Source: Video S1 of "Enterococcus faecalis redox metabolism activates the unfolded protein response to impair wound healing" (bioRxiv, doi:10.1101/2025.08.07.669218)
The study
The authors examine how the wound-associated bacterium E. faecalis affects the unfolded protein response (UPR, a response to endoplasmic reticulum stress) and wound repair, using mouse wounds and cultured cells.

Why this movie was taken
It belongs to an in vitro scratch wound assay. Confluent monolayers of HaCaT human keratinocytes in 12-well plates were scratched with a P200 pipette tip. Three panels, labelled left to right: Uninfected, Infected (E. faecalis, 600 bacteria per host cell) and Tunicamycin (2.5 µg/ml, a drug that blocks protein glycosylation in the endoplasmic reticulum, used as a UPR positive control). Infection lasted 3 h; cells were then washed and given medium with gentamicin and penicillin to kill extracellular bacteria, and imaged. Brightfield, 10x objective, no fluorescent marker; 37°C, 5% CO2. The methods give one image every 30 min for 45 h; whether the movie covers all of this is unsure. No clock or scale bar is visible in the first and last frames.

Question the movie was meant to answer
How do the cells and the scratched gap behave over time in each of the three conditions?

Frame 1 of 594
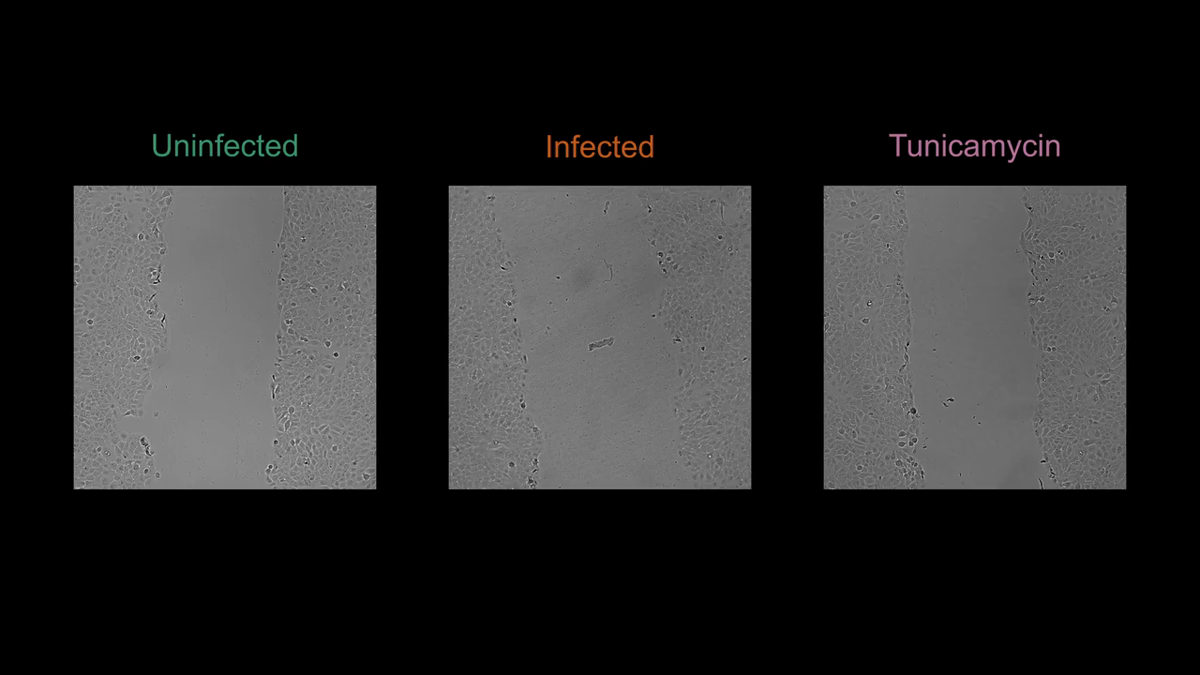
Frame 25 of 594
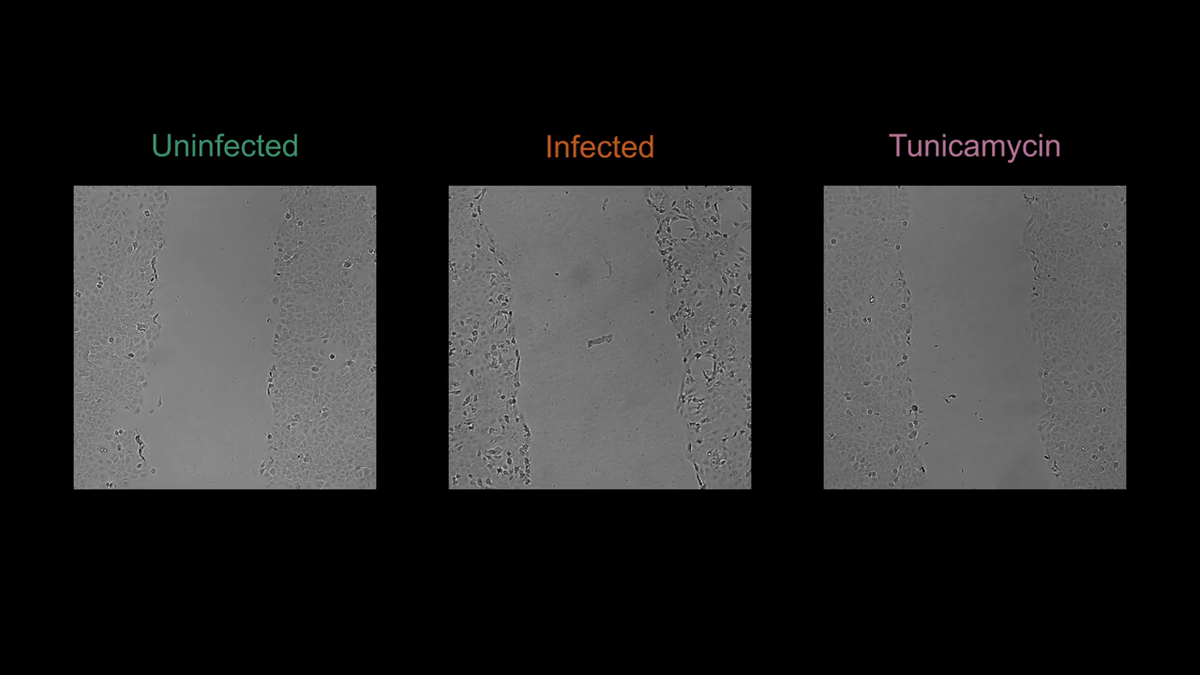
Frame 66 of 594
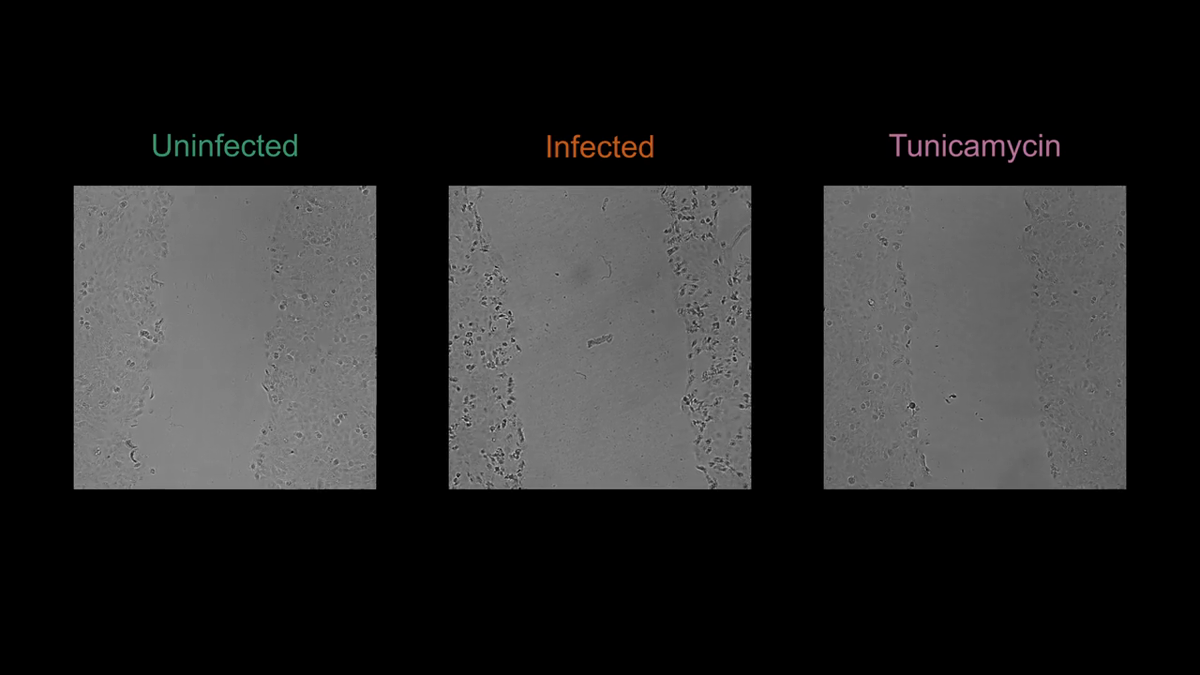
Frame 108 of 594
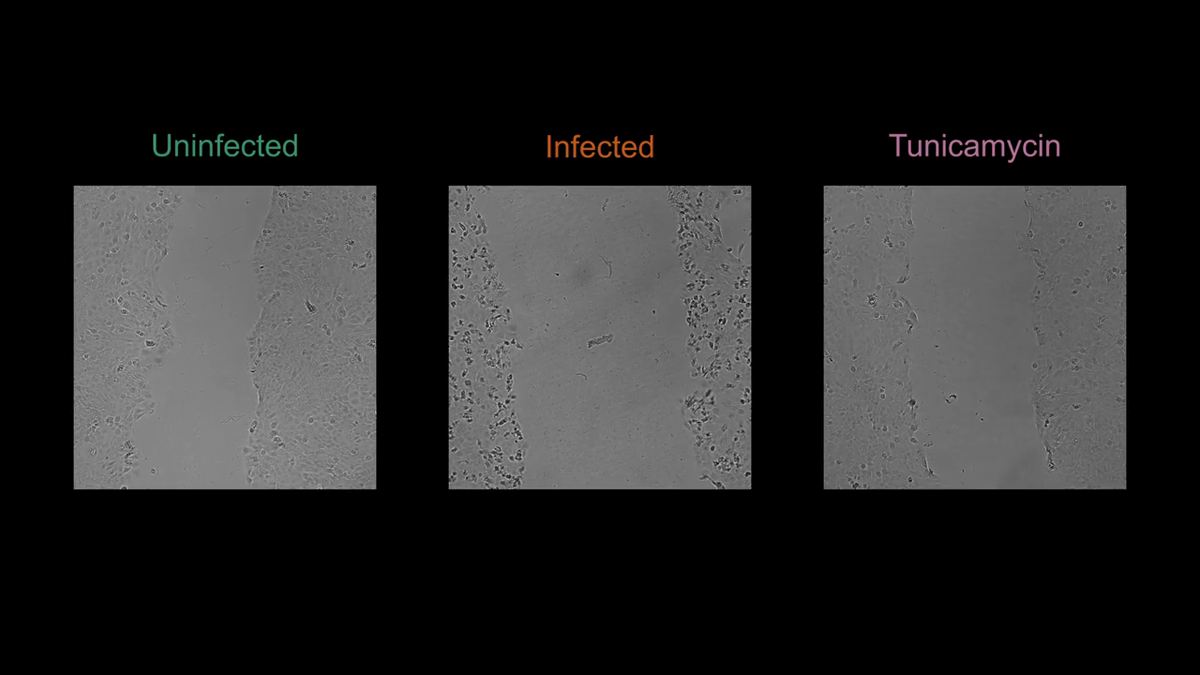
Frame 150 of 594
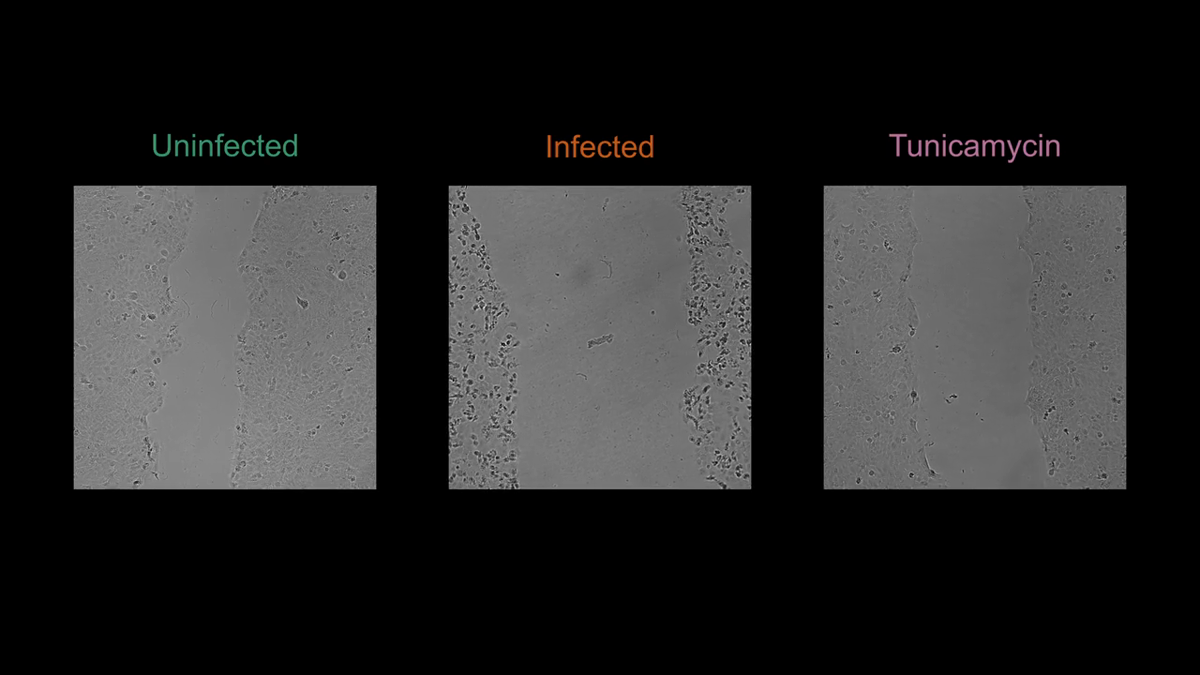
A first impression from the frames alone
Delayed, nearly field-wide collapse of the infected sheet after bacteria were washed off. Seen: the sheet is nearly intact at frame 9, has dark contracted cells on both sides by 18, and is a network of strands and holes by 25-43, deep behind the scratch as well as at it. Background: infection lasted 3 h, then cells were washed and given antibiotics. Inference: at 12 frames per hour, most shape change falls within about 1-3 h and starts almost together on both sides of a cell-free gap. That fits a commitment made during exposure (oxidant, protease, or a cell-autonomous stress threshold) better than damage spreading from the wound. The wash, medium change or residual adherent bacteria could also have triggered weakened cells.

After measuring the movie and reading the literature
Infected skin-cell sheet collapses after bacteria are washed off
In three of five filmed wells of skin cells exposed to Enterococcus faecalis without catalase, a sheet that looked nearly whole at the start of filming pulled into dark clumps and holes within about one to two and a half hours, far behind the scratch as well as at it.

Keratinocytes exposed to E. faecalis for three hours look nearly normal when filming begins, then their sheet comes apart. The first reader saw this correctly. The film holds about fifty half-hour images followed by a freeze. In the infected panel, texture is flat between the first two images, climbs over the next three and nearly plateaus by 2.5 h on both sides, while the empty gap stays flat. Variance rises in 43 of 44 tiles of the outer sheet, against 7 of 44 uninfected and 6 of 44 with tunicamycin. By eye it is patchy: clusters contract, round holes open, and islands of flat cells remain.

Several tests the explanation needs cannot be run: there are no images before the wash, no unwashed or heat-killed wells, and no protease mutants. One available test went against the simplest account. With catalase, WT wells still collapse in 19 and 32 of 48 tiles, bracketing the same movie's catalase-free wells at 27 and 12. Peroxide alone gives 5 of 48. Bulk peroxide is therefore not supported as the agent of this early step, although it may well govern later migration.

What survives is narrower. Four of five catalase-free WT wells exceed all three wells infected with bacteria lacking extracellular electron transport (EET), which stay near background at 7-10 tiles; the fifth nearly overlaps. Wash and antibiotics alone are thus insufficient. EET dependence is inferred from single fields with large batch spread. Onset shows no order with distance from the scratch in four of four WT wells, although a front faster than the half-hour sampling would be missed.

Commitment before the wash is untested. Extracellular counts are still about ten million per ml at 4 h and fall about four logs in the next hour (Fig S3D), while the sheet collapses. Trypan-blue death is unchanged at 3 h and about 10% at 24 h in separate wells, which suggests contraction more than death.

The source paper reports edge retraction by 6 h, suggests shrinkage or detachment, and proposes oxidant injury or ferroptosis. The passages and figures I opened do not describe the interior collapse, its timing or its spatial pattern. The nearest opened paper is the published version (PMC12810646), which concedes that pathways besides peroxide-driven UPR affect migration. Oxidant-driven contraction is known for pneumococcus. This is a real, partly repeated detail of a known kind; the catalase-resistant early step is the loose end worth replicating.

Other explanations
1. Live or dying bacteria acting after the wash. For: ~10^7 CFU/ml at 4 hpi, ~10^3 at 5, ~10^2 at 6 (Fig S3D), overlapping the collapse. Against: deltaEET survives similarly without collapse, so load alone is insufficient; continued WT activity is open. 0.35 as the decisive phase.
2. Bulk H2O2 made by EET. For: deltaEET makes little superoxide (Fig 4C). Against: H2O2 alone 5/48 tiles; catalase wells 19 and 32/48 bracket the catalase-free S6 wells at 12 and 27/48. Contact-delivered oxidant or a different dose is not excluded. 0.3.
3. Well or batch quality (cell density, serum, bacterial dose) rather than EET. For: WT spans 12-44 tiles; single fields. Against: all 3 deltaEET wells are low. 0.25.
4. Wash, medium change or antibiotics as sole cause: 0.03 (11 of 11 deltaEET, uninfected and tunicamycin wells flat); as trigger on WT-weakened cells: 0.2.
5. Damage spreading from the wound: 0.05; no order in 4 of 4 wells, but a front crossing the field in under ~0.5 h cannot be excluded.
6. UPR/IRE1: IRE1i well is lower (34 vs 44/48) and retracts less (Fig 2G), but most collapse remains and tunicamycin gives 6/44. 0.1 as main cause.
7. Protease (GelE/SprE): no mutant shown; 0.15 as contributor.
8. Focus or contrast artefact: <0.02.
Routes overlap, so probabilities do not sum to one.

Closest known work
Nearest: PMC12810646 (opened, passages), the published version of this study: same assay, edge retraction by 6 hpi, EET/ROS explanation of arrested migration. Left as new: interior collapse timed to ~1-2.5 h of filming, no distance order in 4 WT wells, and its presence despite catalase in the displayed wells.
PMC10783075 (opened, passages): pneumococcal H2O2 causes actin rearrangement, microtubule loss and contraction of lung cells, absent in H2O2-deficient mutants; same kind of change, but bacteria were left on and H2O2 is the agent.
PMC8230121 (opened, passages): Group A Streptococcus with human plasminogen causes keratinocyte wound retraction; similar readout, protease mechanism.
PMC5549984 (abstract only): medium from macrophages with GelE/SprE-producing E. faecalis remodels epithelial monolayers.

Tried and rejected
Wave from scratch: no order in 4 of 4 wells. Focus, drift, display scaling: gap SD flat, drift small. Automatic sheet masks failed on deltaEET wells, replaced by fixed outer strips and checked by eye. The 6-20 px edge band was dropped because the edge moves. Normalising to image 0 instead of 1 keeps the ranking: WT 1.92, 2.16, 1.55, 1.43, 1.05; deltaEET 0.99, 0.87, 0.86. S3/S4 WT as replicates: rejected; S1/S3 WT frames correlate 0.92, S2/S4 curves agree within 0.05 though their pixel correlation was 0.62 because the panels differ in scale; Fig 3 legend states re-use. My earlier reading that oxidant was the likely agent, partly from WT+catalase 1.21 vs media 1.42, was withdrawn after WT+H2O2+catalase proved to collapse. Literature searches found no closer report.

